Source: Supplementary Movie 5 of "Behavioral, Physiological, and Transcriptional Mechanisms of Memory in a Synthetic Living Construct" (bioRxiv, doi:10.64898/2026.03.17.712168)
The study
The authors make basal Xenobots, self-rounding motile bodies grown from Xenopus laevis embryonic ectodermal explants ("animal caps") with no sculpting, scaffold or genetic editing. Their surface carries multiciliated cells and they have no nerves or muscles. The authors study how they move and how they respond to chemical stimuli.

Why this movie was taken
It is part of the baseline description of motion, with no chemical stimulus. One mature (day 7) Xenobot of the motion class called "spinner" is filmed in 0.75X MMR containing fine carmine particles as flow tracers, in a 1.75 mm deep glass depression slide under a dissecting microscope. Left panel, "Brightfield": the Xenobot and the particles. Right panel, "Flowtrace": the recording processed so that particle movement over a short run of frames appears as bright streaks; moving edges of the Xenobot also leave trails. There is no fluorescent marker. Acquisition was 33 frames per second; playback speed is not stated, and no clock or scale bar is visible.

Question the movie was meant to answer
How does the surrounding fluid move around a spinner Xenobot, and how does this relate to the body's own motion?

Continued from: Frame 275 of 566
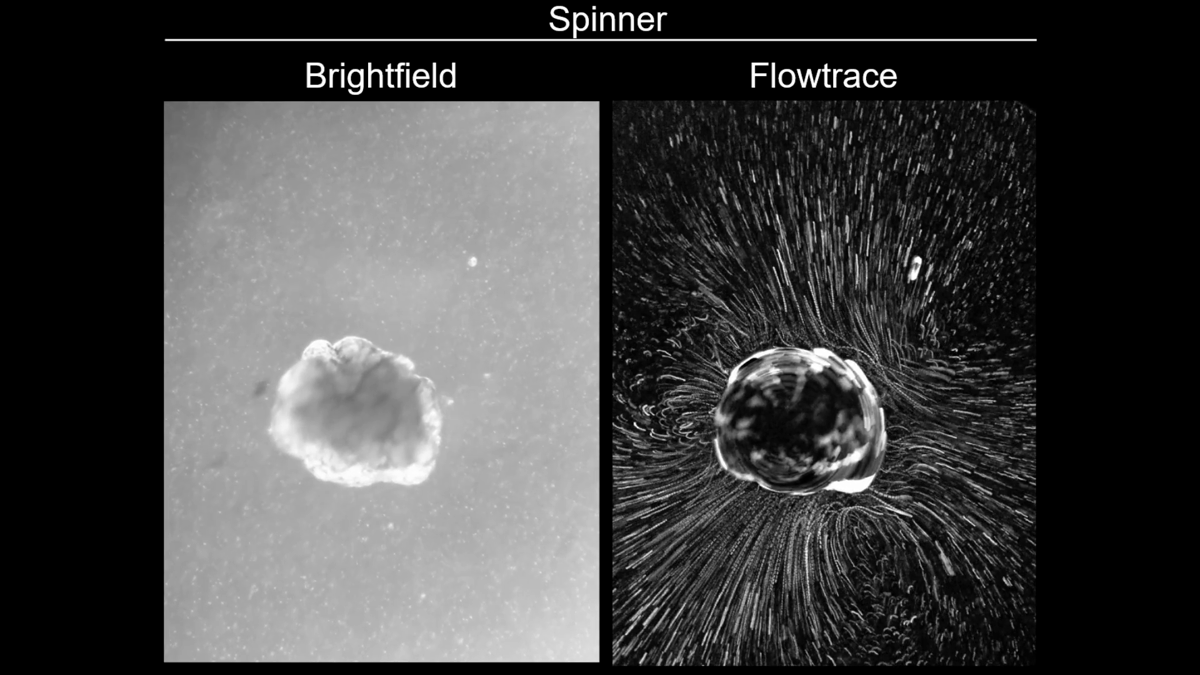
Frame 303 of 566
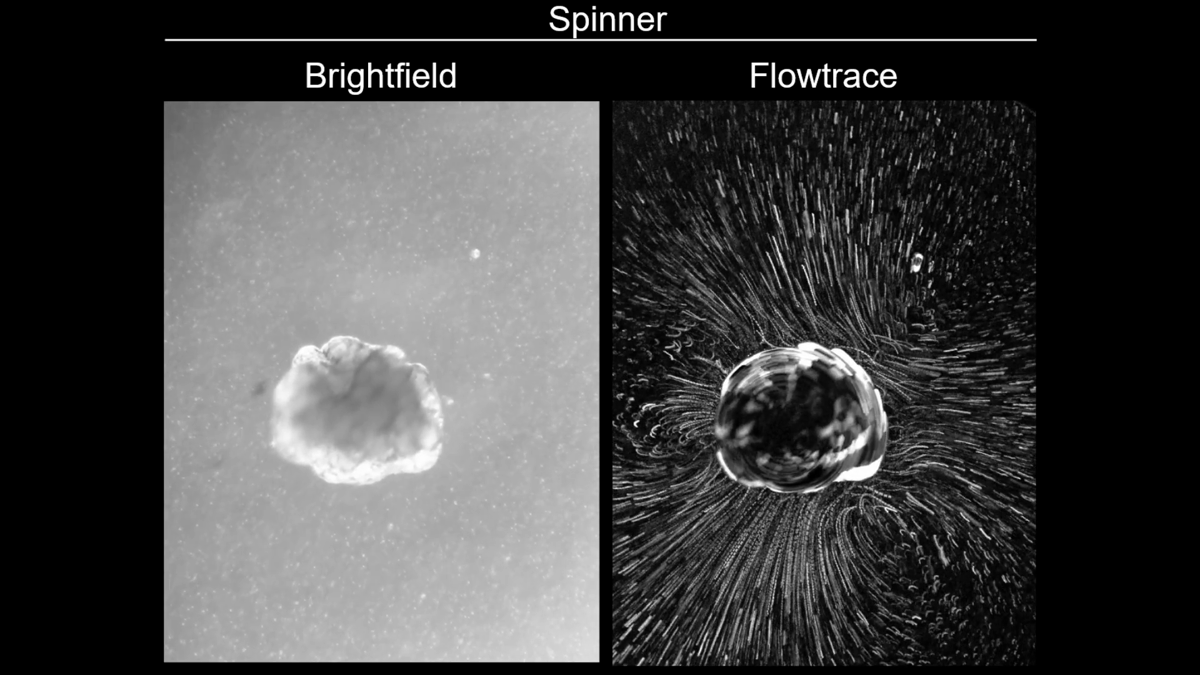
The cilia sustain the same torque, turning the body roughly another 10 degrees anticlockwise, to about 112, with little drift or reshaping. The pumping pattern keeps pace: the eddies beside the left side, beyond the lower corner and on the right flank have all moved around with the epithelium.

The test posed by the expelled clump is now starting. The right-flank eddies have reached the fluid between the clump and the body, and the trace, which anticipates what comes next, shows the clump's path shortened again. In brightfield, however, the clump has not stalled: it still moves outward, about a fifth more slowly than in the last interval, continuing a gradual slowing. Fine particles around it also still flow outward. Distance alone could explain this so far, so the clump does not yet show the edge of the outflow sector sweeping past.

Fine particles on the right flow toward the body, so that sector is an inflow. If its edge reaches the clump and reverses it, the spin would be exposing the same fluid alternately to outward- and inward-pumping regions, probably stirring the surroundings more than a fixed pattern would.

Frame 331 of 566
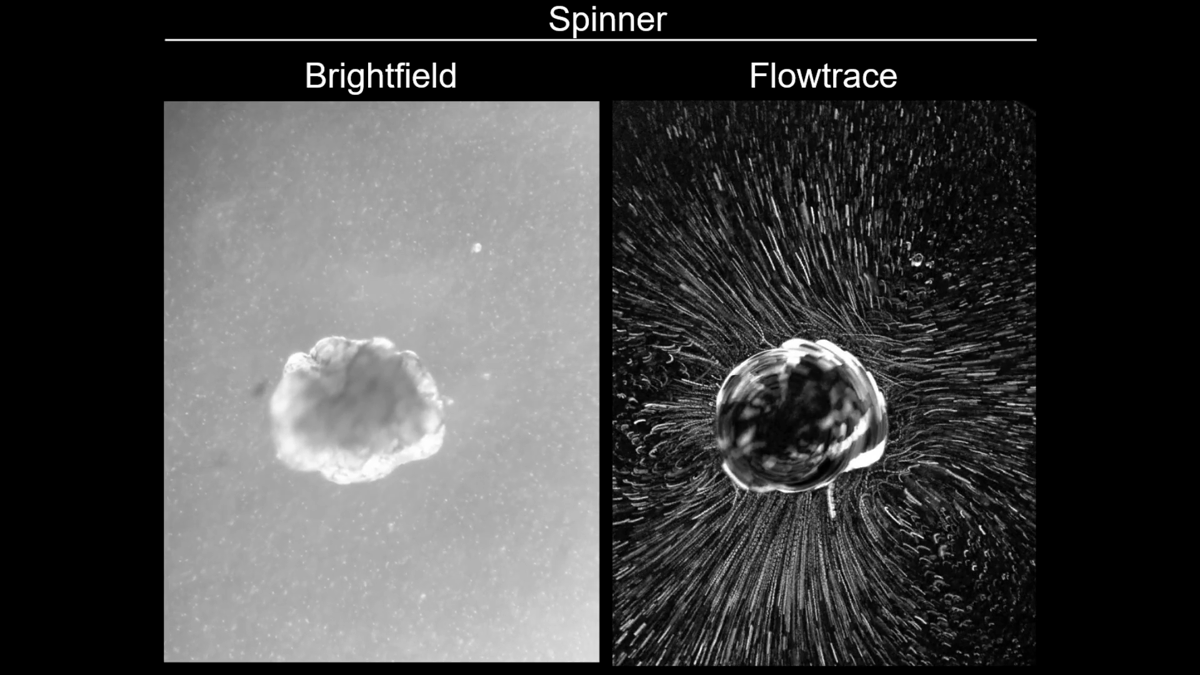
The lower flank now shows its outward pumping most directly. A bright, thick track emerges at the tissue edge and lengthens straight away from it along the fan, while its inner end stays at the edge. A particle or bit of surface material is therefore being driven off by ciliary flow. It was probably swept along or beneath the epithelium first, although shed cells or mucus are also possible. Brightfield does not yet show it, consistent with the trace running ahead.

The cilia keep the torque steady: the body turns roughly another 10 degrees anticlockwise, to just over 120, without reshaping, and the eddies follow.

The earlier clump still creeps outward in brightfield, more slowly again, but its trace has shrunk to a small curl like those of the eddies now around it. The boundary between pumping sectors is probably reaching it. Fine particles show clear inflow on the right, clockwise of the clump, while those around the clump itself still move weakly outward.

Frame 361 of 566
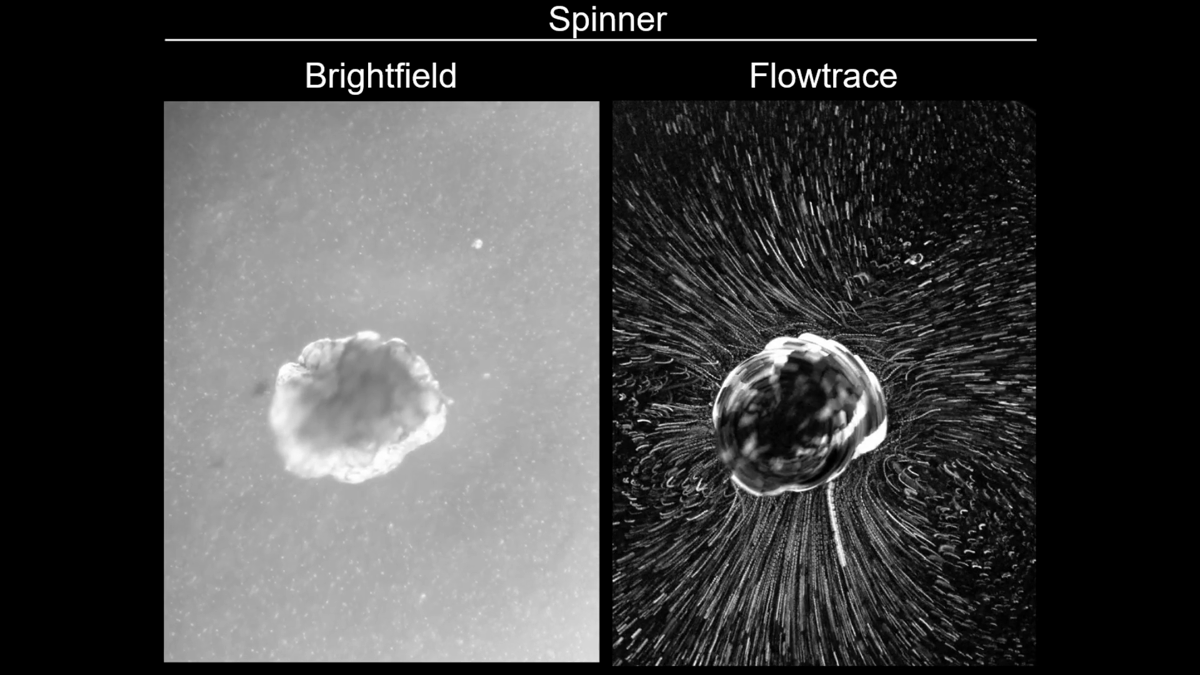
Ciliary outflow along the lower flank keeps driving the newly emerged particle, or bit of surface material, nearly straight away from the tissue. Its track more than doubles in length, with the tip advancing faster early than late. That slowing matches the first clump's expulsion and fits a push concentrated at the ciliated surface. The track's inner end still touches the body, so it may be one particle's retained path or a strand of material; detachment would favour the particle. Brightfield does not yet show it.

The cilia turn the body nearly another 12 degrees anticlockwise, without reshaping, and the eddies beside the lower corner and left side follow. Small curls now lie anticlockwise of the first clump's bearing too, so the sector boundary is probably passing it. The clump barely creeps outward in brightfield and is essentially stalled in the trace. Fine particles around it have almost stopped, while those farther clockwise flow toward the body. The clump therefore seems to sit at the edge of the right-hand inflow, which has not yet reversed it.

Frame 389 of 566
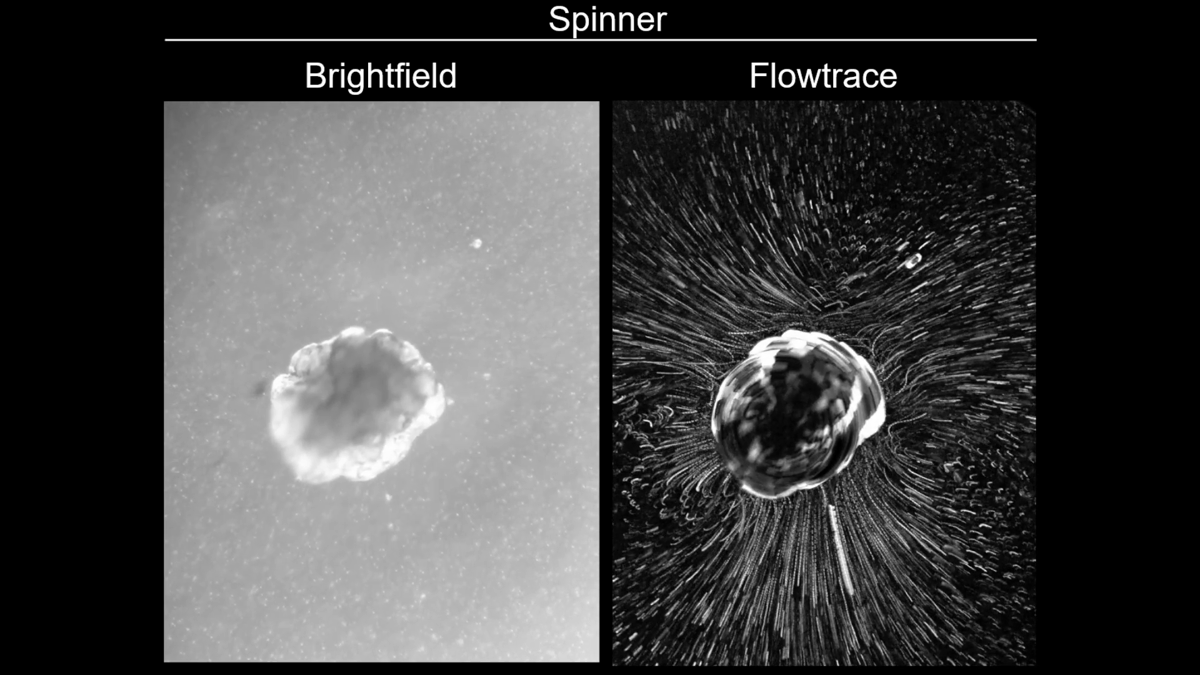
The ciliary outflow along the lower flank is carrying off a single free particle. The inner end of its track has detached from the tissue and now retreats outward while the tip advances more slowly. Brightfield shows a bright speck just off the same edge, so this is a compact particle, or bit of shed material, rather than an attached strand. The track stays straight while the body turns roughly another 11 degrees anticlockwise, to about 145, again indicating push outward more than swirl.

The first clump seems to be at its turning point. Its outward creep in brightfield has essentially stopped, with at most a slight shift back, and the fine particles around it have just changed from outward to very slightly inward motion. In the trace its curl has stretched into a short loop pointing toward and away from the body, among lengthening tracks of similar orientation. This is what would be expected if the sector boundary has passed and weak inflow is starting, but a sustained inward path is still needed to establish it.

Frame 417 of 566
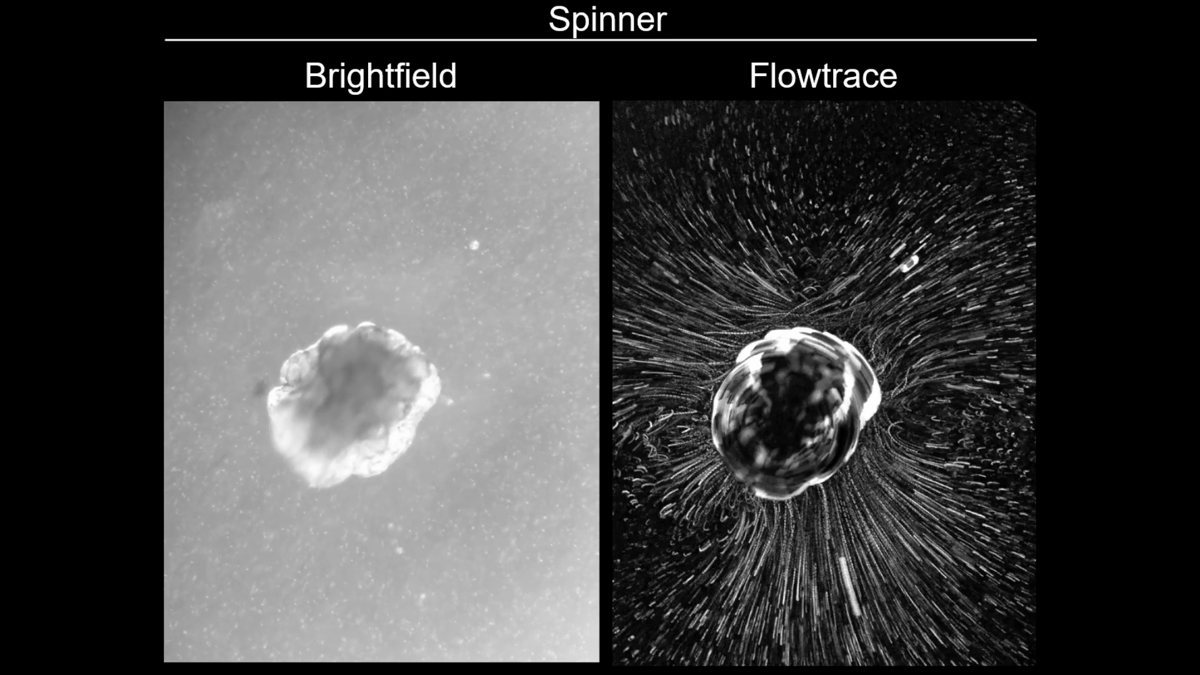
The sector the clump now occupies is drawing fluid in, as the earlier test predicted. The clump has reversed: in both panels it shifts slightly but consistently back toward the body, and fine particles around it move the same way. The curls around it have given way to longer radial tracks, while the curled boundary has moved on anticlockwise to above the body. Spin has thus carried an outward-pumping and then an inward-pumping region past the same fluid. Inflow is weak at the clump's distance but about three times faster in the broad sector nearer the tissue.

The cilia still supply a steady torque, turning the body nearly another 12 degrees, to about 157, without reshaping. On the lower flank, brightfield now shows the free particle well clear of the tissue and still moving out. Its track shortens as the inner end follows the slowing tip outward, again fitting a push that weakens away from the cilia. The arch off the blunt corner, now on the right, has opened into a clearer loop where streams turn between sectors.

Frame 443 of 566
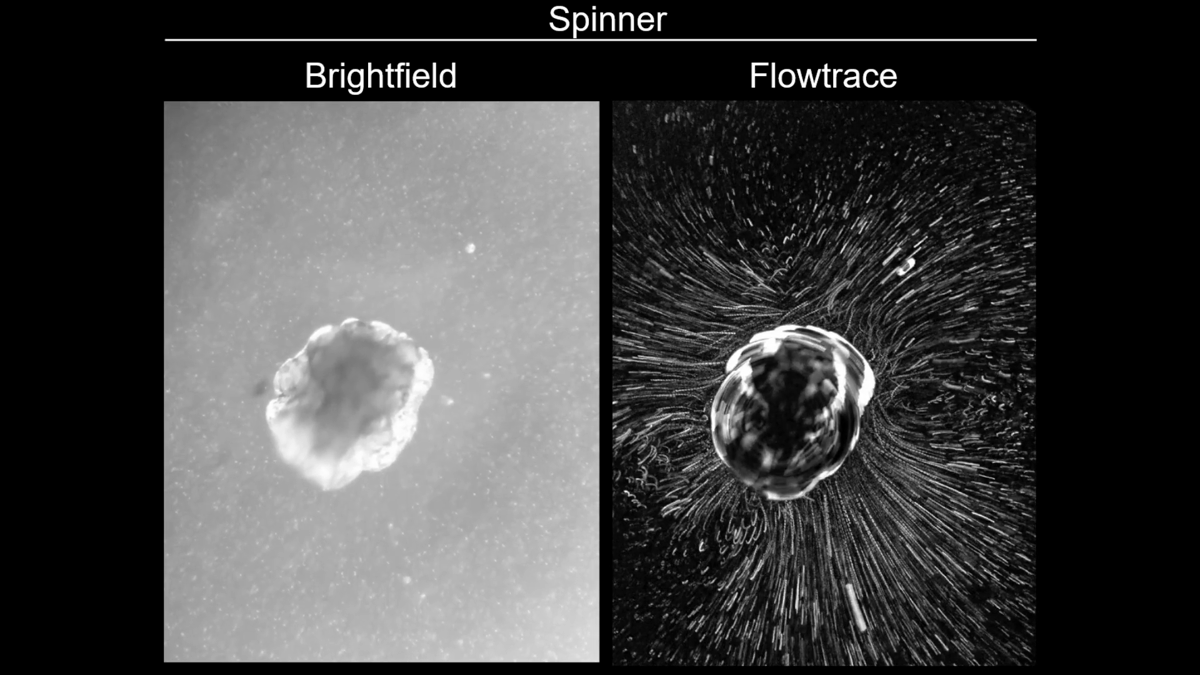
The broad sector keeps drawing the clump in. It continues back toward the body in both panels, moving nearly twice as fast as in the last interval, so its earlier reversal was not jitter. Fine particles around it move inward at a similar speed, which confirms that the clump reports the local flow.

Meanwhile the opposite flank keeps pumping outward: its expelled particle moves on in brightfield, and its track shortens as the particle slows with distance from the cilia. Outward- and inward-pumping regions are therefore active at the same time on different parts of the epithelium.

Steady ciliary torque turns the body almost another 11 degrees anticlockwise, to about 168, without reshaping. The curls above the body and those at the lower left move around with it. The lower-left curls border the narrow stream, and some now lie below the tissue, invading the edge of the outflow fan. If the pattern is fixed in the epithelium, they should eventually reach the second particle and stall or reverse it, an independent repeat of the clump test.

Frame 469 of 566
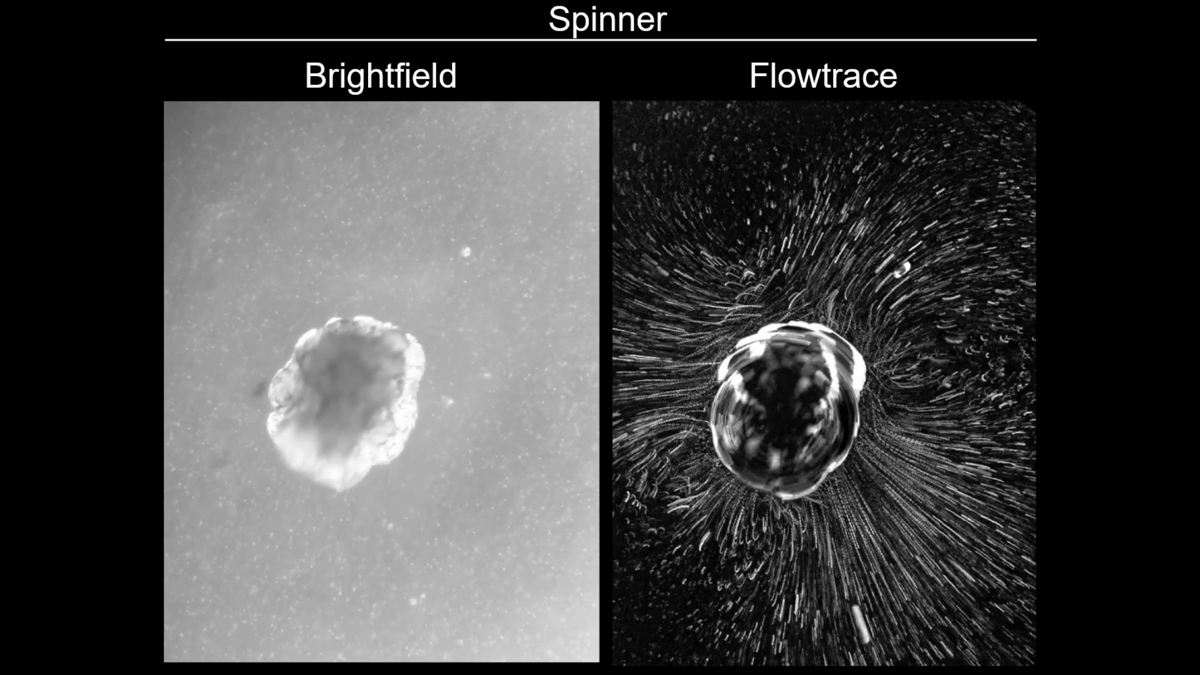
Ciliary pumping now shows its imbalance. The clump keeps being drawn inward while the opposite flank drives its particle out. In brightfield the two are at similar distances from the body's centre, yet the expelled particle covers nearly four times the clump's distance. Fine particles nearer the tissue show the same contrast: outflow along this flank is more than twice as fast as inflow through the broad sector. Outflow also occupies more of the circumference than inflow, so the in-plane currents do not balance. Continuity then requires fluid to enter from above or below the focal plane.

The expelled particle's track shortens again, as expected for outflow weakening with distance.

Steady torque turns the body nearly another 11 degrees anticlockwise, to about half a turn in all, without reshaping. The curls above it move toward the upper left, while those below advance farther under the tissue, replacing the edge of the outflow fan. They have not reached the second particle's bearing, so the repeat test is still open.

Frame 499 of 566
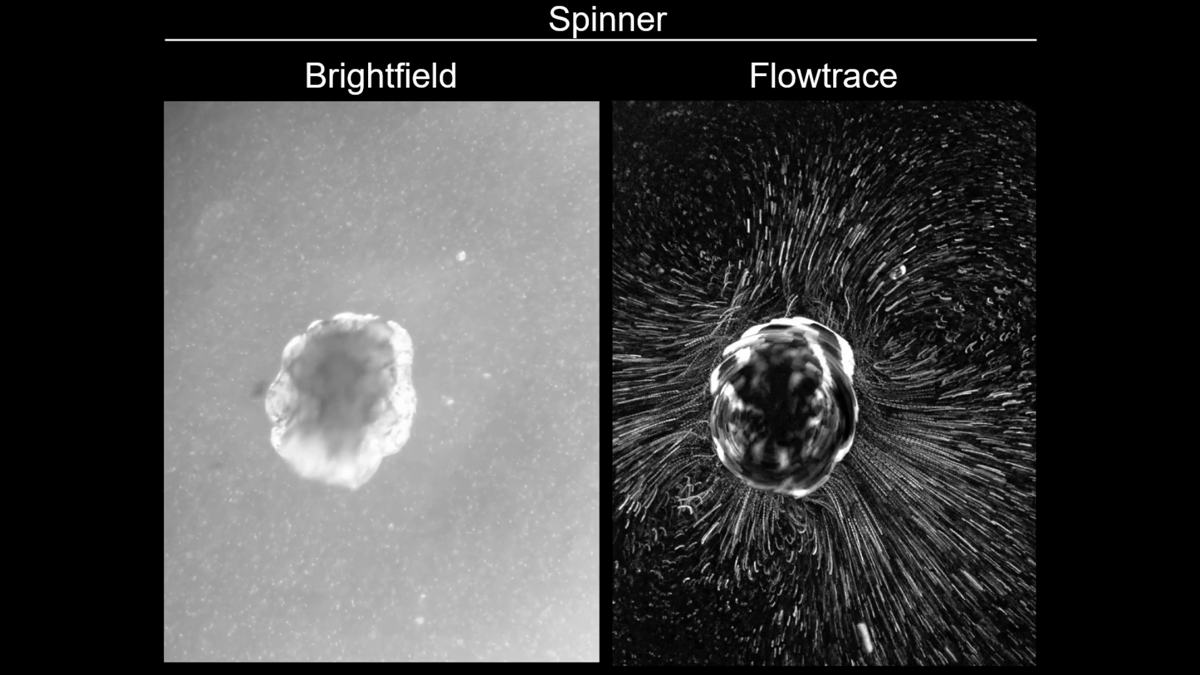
Ciliary pumping keeps both flows going as the spin carries them round. The inward sector draws the clump another small step toward the tissue, while the opposite flank drives its particle out, now about three times as far as the clump. That is less contrast than before, because the expelled particle has slowed as it moves farther out, as its shortening track also shows. Their speeds are therefore no longer a fair comparison of the two sectors.

Steady torque adds about 12 degrees, to about 190, with no reshaping, so the body has passed half a turn. Above the body, straighter tracks replace curls as those curls move toward the left. On the right, tracks arch from the outflow flank toward the inflow sector, suggesting that some expelled fluid bends back toward the body. Because this boundary keeps rotating, individual parcels may not complete the loop.

The curls beneath the tissue advance again but remain short of the second particle's bearing, so its stall-or-reverse test is still open.

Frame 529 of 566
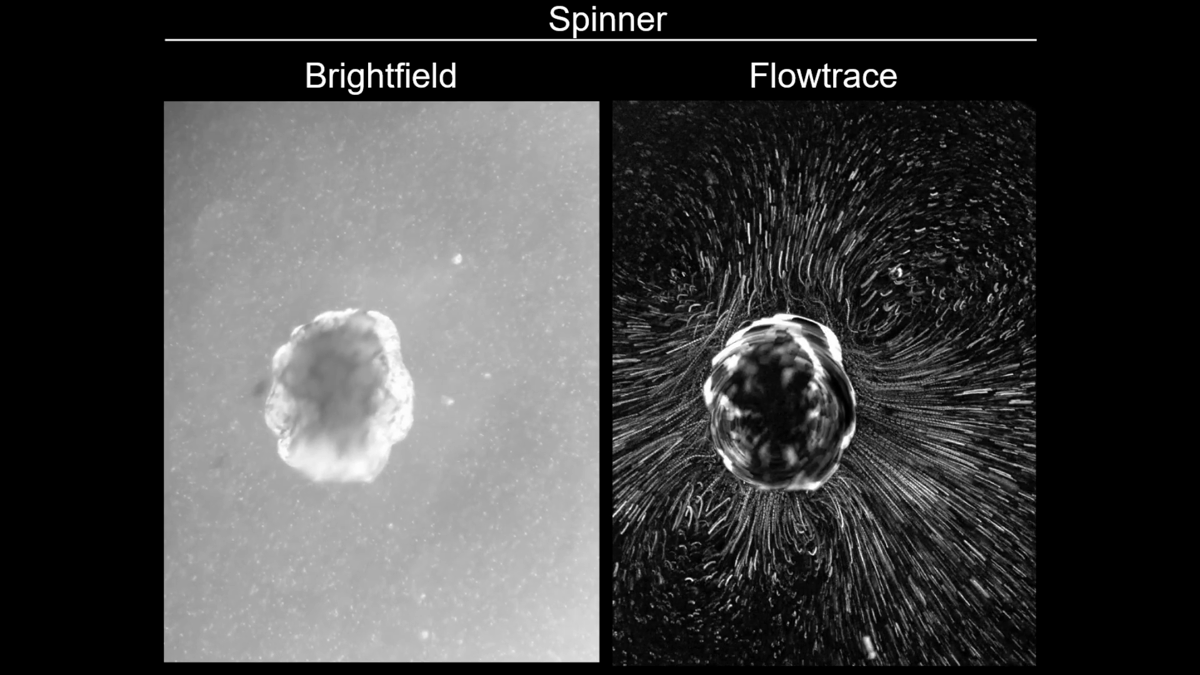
The cilia have now turned the body past half a revolution, to about 203 degrees, with roughly 12 degrees here and no reshaping, and the pumping pattern has come round with it, matching the tissue's rotation to within a few degrees. The narrow stream and its flanking eddies, which began near the upper end, now lie beneath the tissue, while the broad inflow sector faces above. This is the strongest evidence yet that the pattern belongs to the epithelium. The body also creeps a few hundredths of its width away from the lower-right outflow, its strongest. It has crept at about this rate all along, in a direction that has swung round as it turned, so the thrusts may not cancel exactly, though turning about an off-centre point could mimic that.

The clump is still drawn inward in brightfield, but in the trace its path shrinks as curls from the right gather around it. The next sector boundary is probably arriving; if so, inflow there should soon stall and give way to outflow.

The second particle keeps moving outward and slowing. The lower eddies remain short of its bearing, so its reversal is untested.

